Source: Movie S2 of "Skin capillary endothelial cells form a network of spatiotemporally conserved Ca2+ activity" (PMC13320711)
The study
The authors use two-photon microscopy through the intact palmoplantar (hairless) skin of living, anaesthetised adult mice to record calcium activity in individual capillary endothelial cells, and return to the same regions later.

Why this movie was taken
It is part of the basic description of uninjured, untreated skin. Mice are VECadCreER; Rosa26-CAG-LSL-GCaMP6s; LSL-H2B-mCherry, induced with tamoxifen, so endothelial cells express the calcium sensor GCaMP6s (green, brighter when calcium rises) and a nuclear marker, H2B-mCherry (magenta). Left panel: Day 0. Right panel: the same region 24 h later (Day 1). Each recording is 300 frames, 3.44 s apart (17 min 12 s); a clock is at lower right. The imaged volume is about 12 µm deep (5 optical sections). After the timelapse, a still maximum intensity projection of GCaMP6s over the whole recording is shown for each day in a fire colour scale (dark purple low, white high). Scale bar 20 µm.

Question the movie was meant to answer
How does calcium activity in individual endothelial cells compare between two recordings of the same region made 24 h apart?

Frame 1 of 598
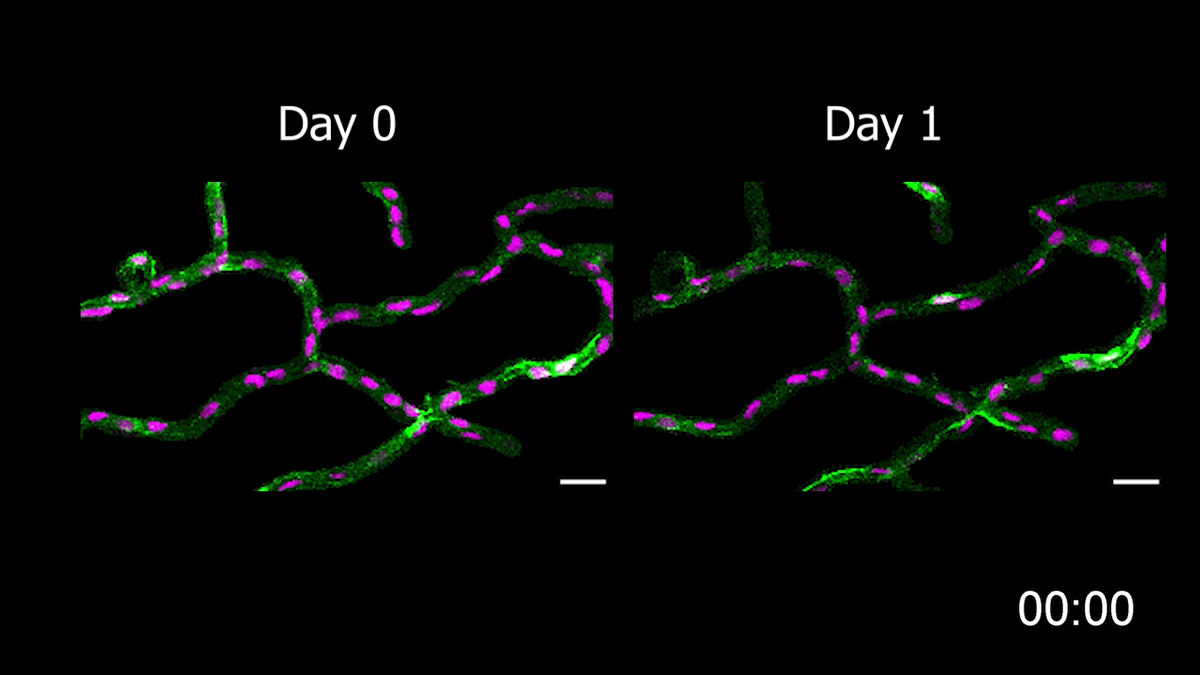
These are skin capillaries, narrow tubes whose walls are built from thin, flattened endothelial cells joined edge to edge, with nuclei stretched along the vessel. The plexus branches and loops, and its apparent blind ends are probably where vessels leave the roughly 12 µm imaged depth. In endothelium generally, cytosolic calcium rises through IP3-driven release from the ER and entry across the plasma membrane, in response to flow or to ligands. It feeds into nitric oxide production, junction control and cell behaviour. GCaMP6s reports that calcium, and H2B-mCherry marks each nucleus so that a signal can be assigned to a cell. The experiment asks whether a cell's activity is a lasting property or is reshuffled within a day.

At time zero activity is sparse: most cells on both days are dim, while a few are bright along their length. On both days a cell or small group on the curved segment near the right edge is high, and so is wall near the vessel crossing. On Day 1 a cell in the middle branch and stretches at the lower and upper borders are also bright. The branching pattern is preserved, and most nuclei can be matched. The exceptions matter: nuclei in the Day 1 side branch, small loop and lower upper-border fragment are faint or missing, so those cells probably lie at the edge of the imaged depth on that day. One frame cannot separate a transient from sustained calcium or uneven sensor expression.

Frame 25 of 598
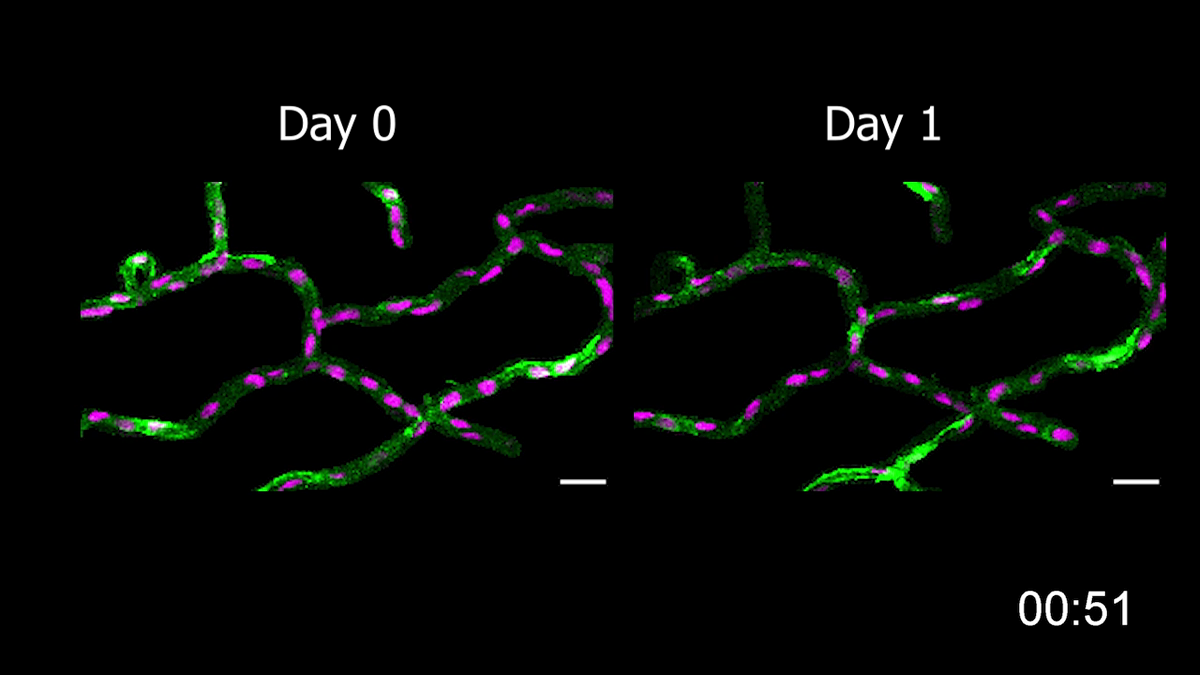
Individual endothelial cells are firing separate calcium transients lasting seconds to tens of seconds, against a few cells that stay high. Sensor expression cannot change this quickly, so the flickering is calcium, probably repeated IP3-driven ER release and reuptake. On Day 1, wall beside the crossing dims within about 6 s, brightens by 17 s, fires again at about 27–34 s and is dim by 44 s. Neighbours along one route rise in order: a strip at the foot of the bend at 17–24 s, the short connecting segment at about 30 s, the middle branch from 34 s and its far end from 48 s. This could be a slow hand-off between cells, although each stretch makes its own rise, the order could be chance, and no continuous wave crosses the network. Signal along the lower branch builds from its fork from about 30 s and joins a rekindled lower-border stretch, so neighbours there may also be coupled.

On Day 0 the lower-border stretch fires at about 0:27–0:51, and the crossing quiets while the small loop and a lower-left stretch brighten. The lack of synchrony argues against one shared trigger, such as a global flow change. The curved segment stays high on both days, which fits sustained calcium, although high sensor expression remains possible there.

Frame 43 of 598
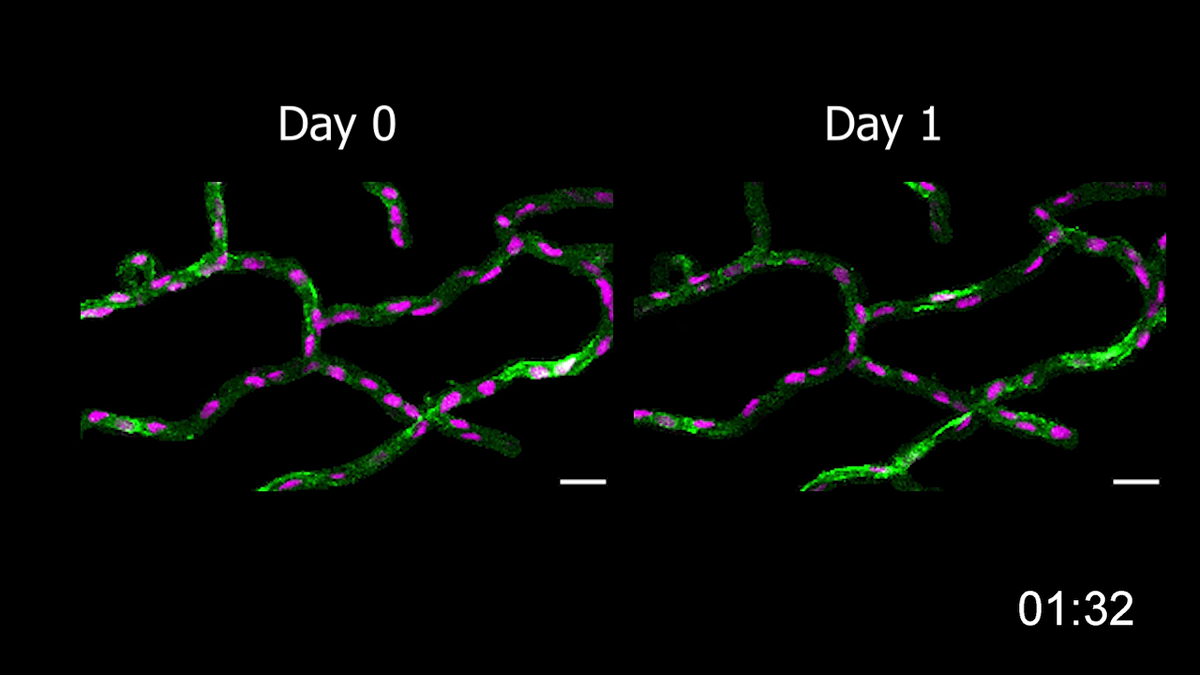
Some endothelial cells are firing repeatedly, each on its own schedule, which fits cycles of ER calcium release and refilling within a cell. On Day 1 the short connecting segment pulses about every 10 s, at 0:51, 1:01 and 1:12–1:19, and is down by about 1:26. In the middle branch, the cell near the far junction began at 0:48, as its neighbours were fading; it peaks at 0:58 and is off by 1:12. When the neighbour fires again at 1:32, with signal over its nucleus and thin processes, the far cell stays quiet, so any hand-off along this vessel is not obligatory. Wall between the crossing and the curved segment fires twice, at about 1:03 and 1:17.

The lower-border stretch on Day 1 dims and then rekindles at 1:26 while the adjoining lower branch stays high, which weakens the case for tight coupling there. Wall in the stub beyond the crossing brightens from 1:15.

On Day 0 the small loop fades and the lower-left stretch fires again at about 1:26. The curved segment remains high on both days, so long-lasting and brief signals coexist within one plexus.

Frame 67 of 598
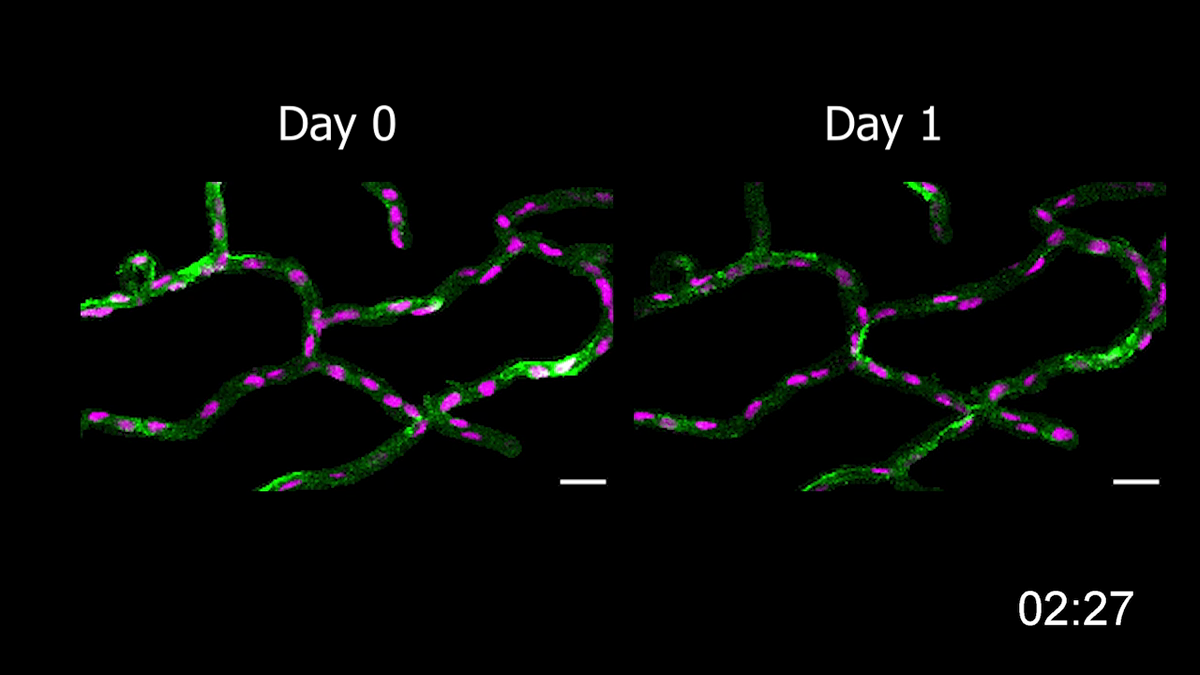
Calcium now rises in short runs of neighbouring cells as well as in single cells. On Day 0, a thin strip of wall along the bend lights at 1:32 and peaks at 1:39. The short connecting segment below it peaks a few seconds later, at 1:43–1:46, and the run, over more than one nucleus, has largely fallen by 1:56. This order fits spread from the bend into its neighbour, probably through gap junctions, although a shared local stimulus could do the same; the rise did not go on through the network.

Other Day 0 cells repeat: a middle-branch cell fires at 1:53 and again at 2:21, with signal farther along at 2:27–2:31. The lower-left stretch, last bright around 1:32, flares from 2:14 and is down by 2:27, which fits ER release, rapid clearance and recovery.

On Day 1 the short connecting segment rekindles at about 1:37, 2:10 and 2:27, while the lower branch declines. Activity therefore recurs in matching places on both days, though cell identity is unproven. The Day 1 curved segment is less steady than its Day 0 counterpart: it weakens after about 1:45, while the Day 0 segment stays high.

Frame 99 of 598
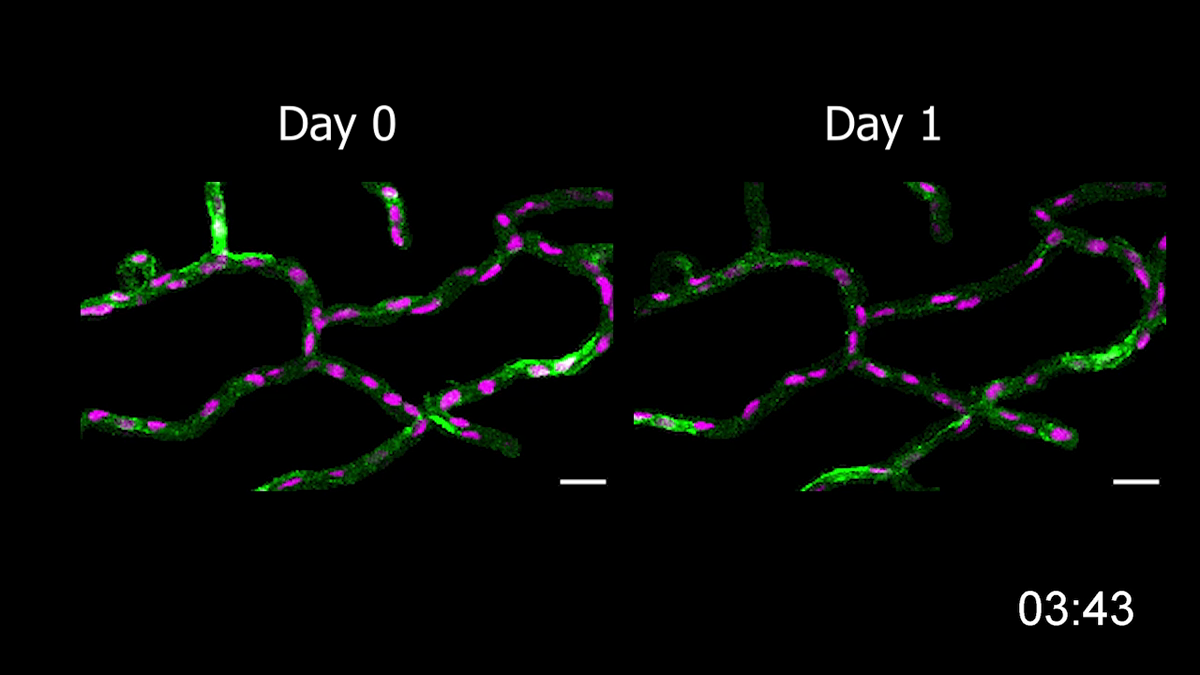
Endothelial cells differ in how long each calcium rise lasts, as well as in when they fire. On Day 0, the small loop refires by 2:41, stays high for roughly 50 s and is down by 3:43, whereas a cell between the connecting segment and the crossing is bright at 2:41 and off by 2:55. The brief signal fits a single ER release quickly pumped away; the longer one probably needs continued IP3 or calcium entry. The upper side branch rises from about 3:05 and is still high at 3:43, when a thin strip of wall joins it at the junction.

On Day 1, activity passes in steps through neighbouring wall: the vessel from the crossing toward the curved segment peaks at 3:09, the base of the stub at 3:12–3:29, and the outer stub from 3:26. At 3:43 the first two are low but the outer stub is only fading. This could be a slow, local hand-off between neighbours, though independent firing would look similar. The lower-left end and lower-border stretch are then high together, although they lie on separate vessels. The curved segment remains active on both days, so this site's activity persists while its neighbours fluctuate.

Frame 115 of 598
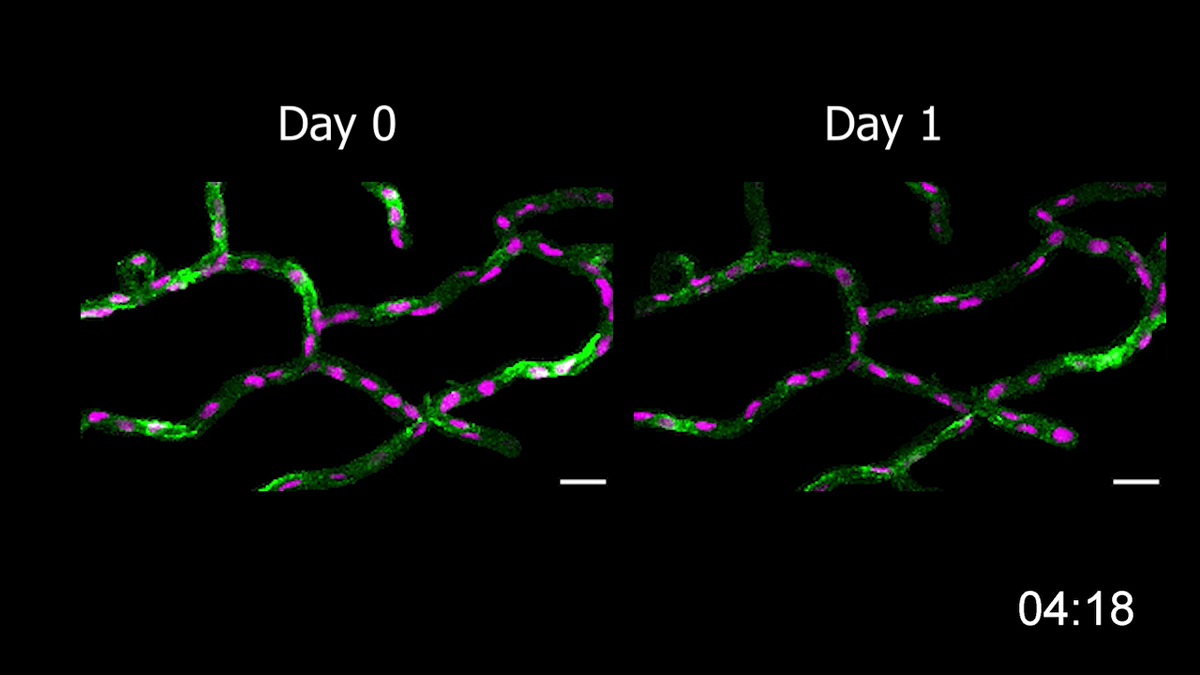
Calcium activity is passing between different endothelial cells, with brief rises ending as others begin and no wave linking them. On Day 0, the upper side branch stays high until 3:53 and falls by 4:00, after roughly 50 s of activity, another of the longer rises. A middle-branch cell and wall near its junction flare at 3:50 and soon weaken. The lower-border stretch peaks around 4:07. The lower-left stretch starts faintly at 4:11 and is strong by 4:18, when the bend and wall left of the side-branch junction also fire. The short connecting segment barely joins the bend, unlike at 1:43, so any coupling there is probably conditional rather than fixed.

On Day 1, signal in the lower-border stretch reaches into the lower branch by 4:00, and both dim by 4:07. This could be local spread, or one long cell spanning the join. The thin bright strip beside the crossing is not a remnant of it: that strip has held much the same level since the start, so it probably belongs to a cell with sustained calcium or more sensor. The curved segment stays active on both days.

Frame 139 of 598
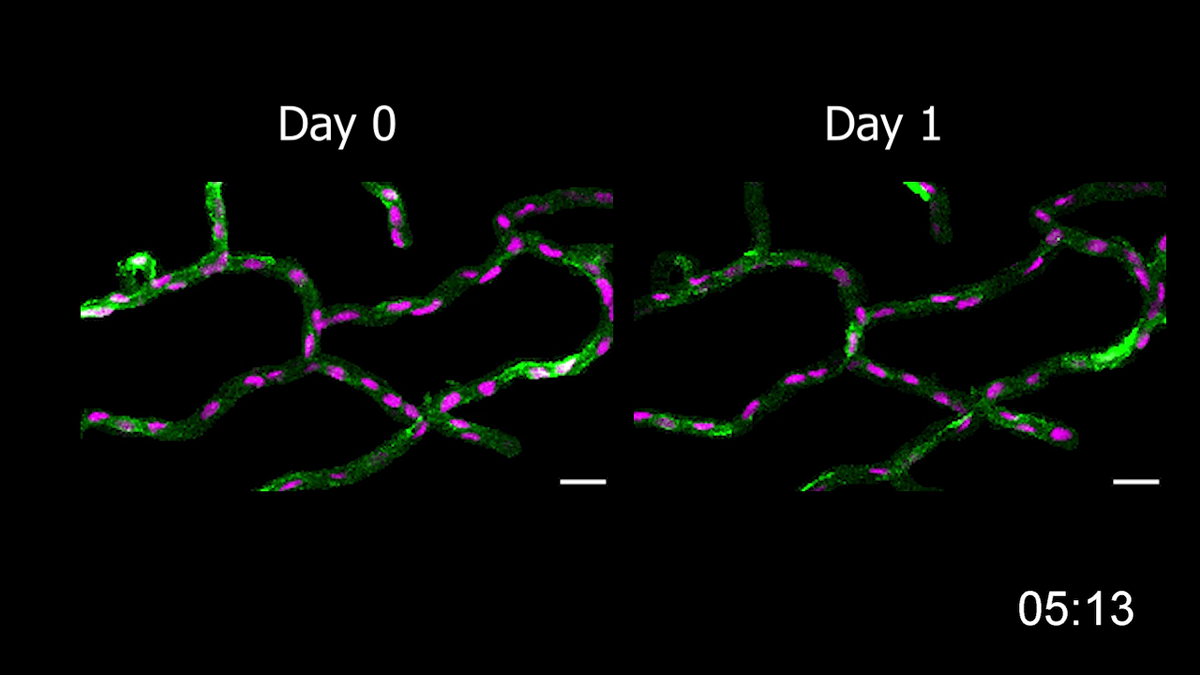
Some endothelial cells are repeating their own style of calcium rise, while others take brief turns. On Day 0, the small loop rekindles by 4:38 and is still high at 5:13. This is another prolonged rise, starting about two minutes after the last, which suggests a slow cell-intrinsic cycle with sustained IP3 or calcium entry. Its Day 1 counterpart stays mostly dim, but the nucleus there is barely visible, so the loop probably lies partly outside the imaged depth and cannot be called inactive. The Day 0 bend peaks at about 4:24–4:28 and fades by 4:45, the lower-left stretch is off by 4:38, and a middle-branch cell flares only around 4:55. The upper-left vessel's outer end rises at 5:06, while the wall between it and the loop stays low.

On Day 1, the upper-border vessel fragment brightens gradually until 5:13, when the short connecting segment refires. The main patch of the curved segment stays high, and a separate piece of wall just up the curve adds brief pulses, at 4:38 and 5:02, so steady and pulsing cells probably lie side by side there.

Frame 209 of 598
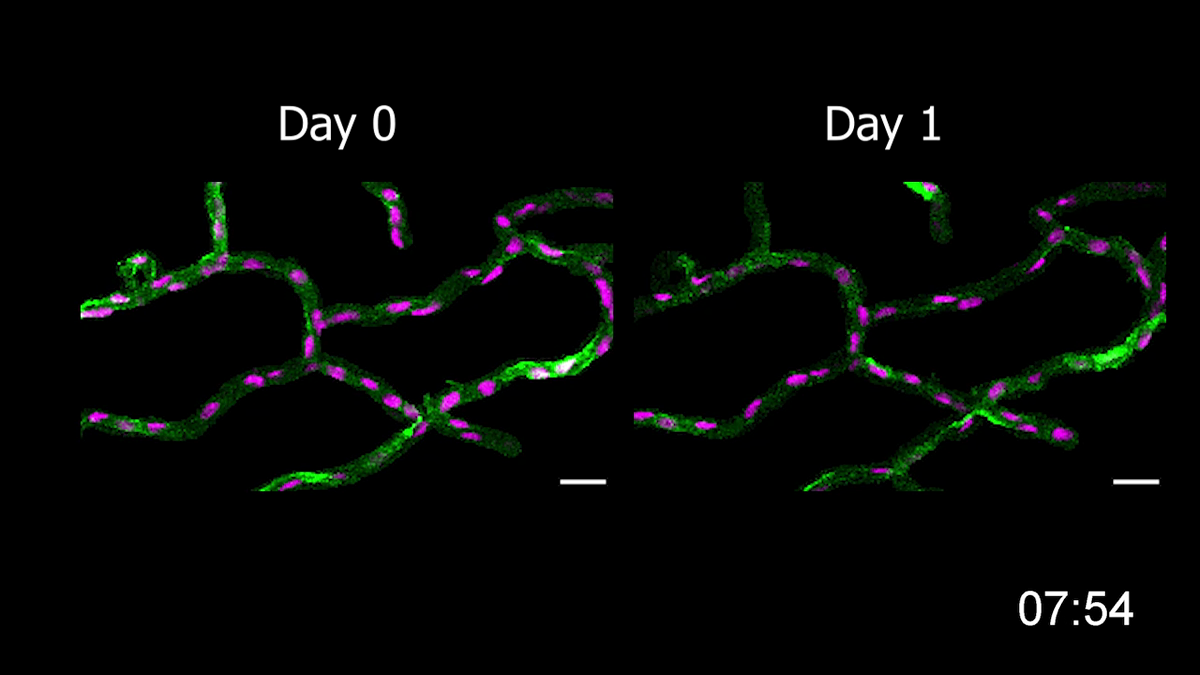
Individual endothelial cells keep returning to activity, each at its own pace, without recruiting the whole plexus. On Day 0, the small loop is quiet by 5:40, rises from 6:01, peaks around 6:14 and is down by 6:35. It began this rise about 90 s after the last one, compared with about 110 s before, so the slow cycle continues with some variation, probably because IP3 supply or ER refilling fluctuates. The lower-left stretch and the wall between the bend and connecting segment are both high at 5:40 and low by 6:08, although the vessel between them stays dim, which argues against direct spread. Activity is then seen in the middle branch at 6:35, the bend at 6:42, beside the side-branch junction at 6:56–7:03 and in the lower-border stretch from 7:27, strongest at 7:54.

On Day 1, the lower-left end is high at 6:35 and 7:03, then fades; the connecting segment fires at 6:49–7:23 and the lower branch near 7:16. The crossing rises by 7:30 and is active again at 7:54. The lower-left site is thus active on both days, perhaps with different durations. The curved segment remains active on both days, strengthening the case for a persistent local difference, though not proving the same cells are responsible.

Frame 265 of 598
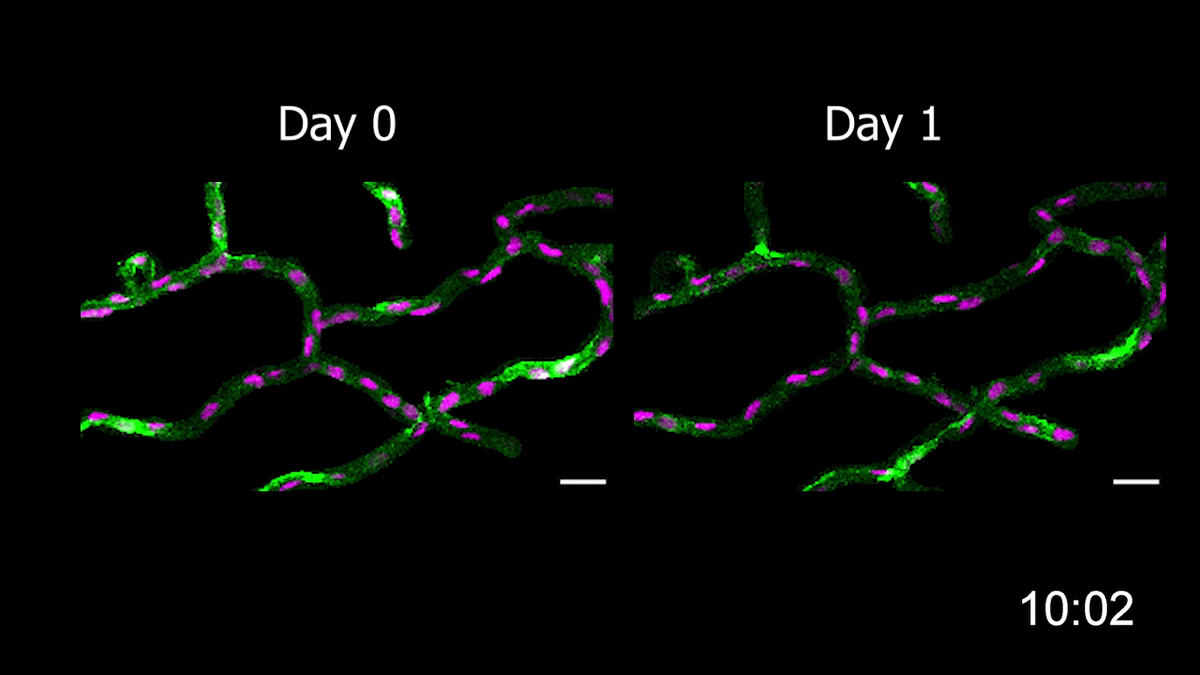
Endothelial cells that had been quiet are joining in, so a silent stretch of several minutes does not mark a cell as inactive. On Day 0, the upper-border vessel fragment shows only a faint rise by 9:00. GCaMP6s then surges around its middle nucleus at 9:13–9:17, covers all three nuclei at 9:20, is strongest at the upper end from 9:31 and lingers there at 9:41. This order fits spread from one cell into its neighbours within about 15 s, through gap junctions or a local signal, although one long cell overlapping its neighbours could look similar. The matching Day 1 fragment, bright at its upper end until 8:39, fades over this interval, so this site is active on both days at a different tempo.

On Day 0, the side branch and its junction flare at 8:15 and settle by 8:39. The middle-branch cell is high at 8:39–9:00 and again at about 10:00, when the lower-left and lower-border stretches also refire.

On Day 1, the crossing falls after 8:01 and the lower branch rises only weakly. The lower-border stretch fires at 8:39–8:46 and the fork next to it a few seconds later, perhaps a local hand-off. A thin strip along the bend fires at 9:13–9:20, and the side-branch junction, lower branch and stub are high at 10:02. The curved segment persists on both days.

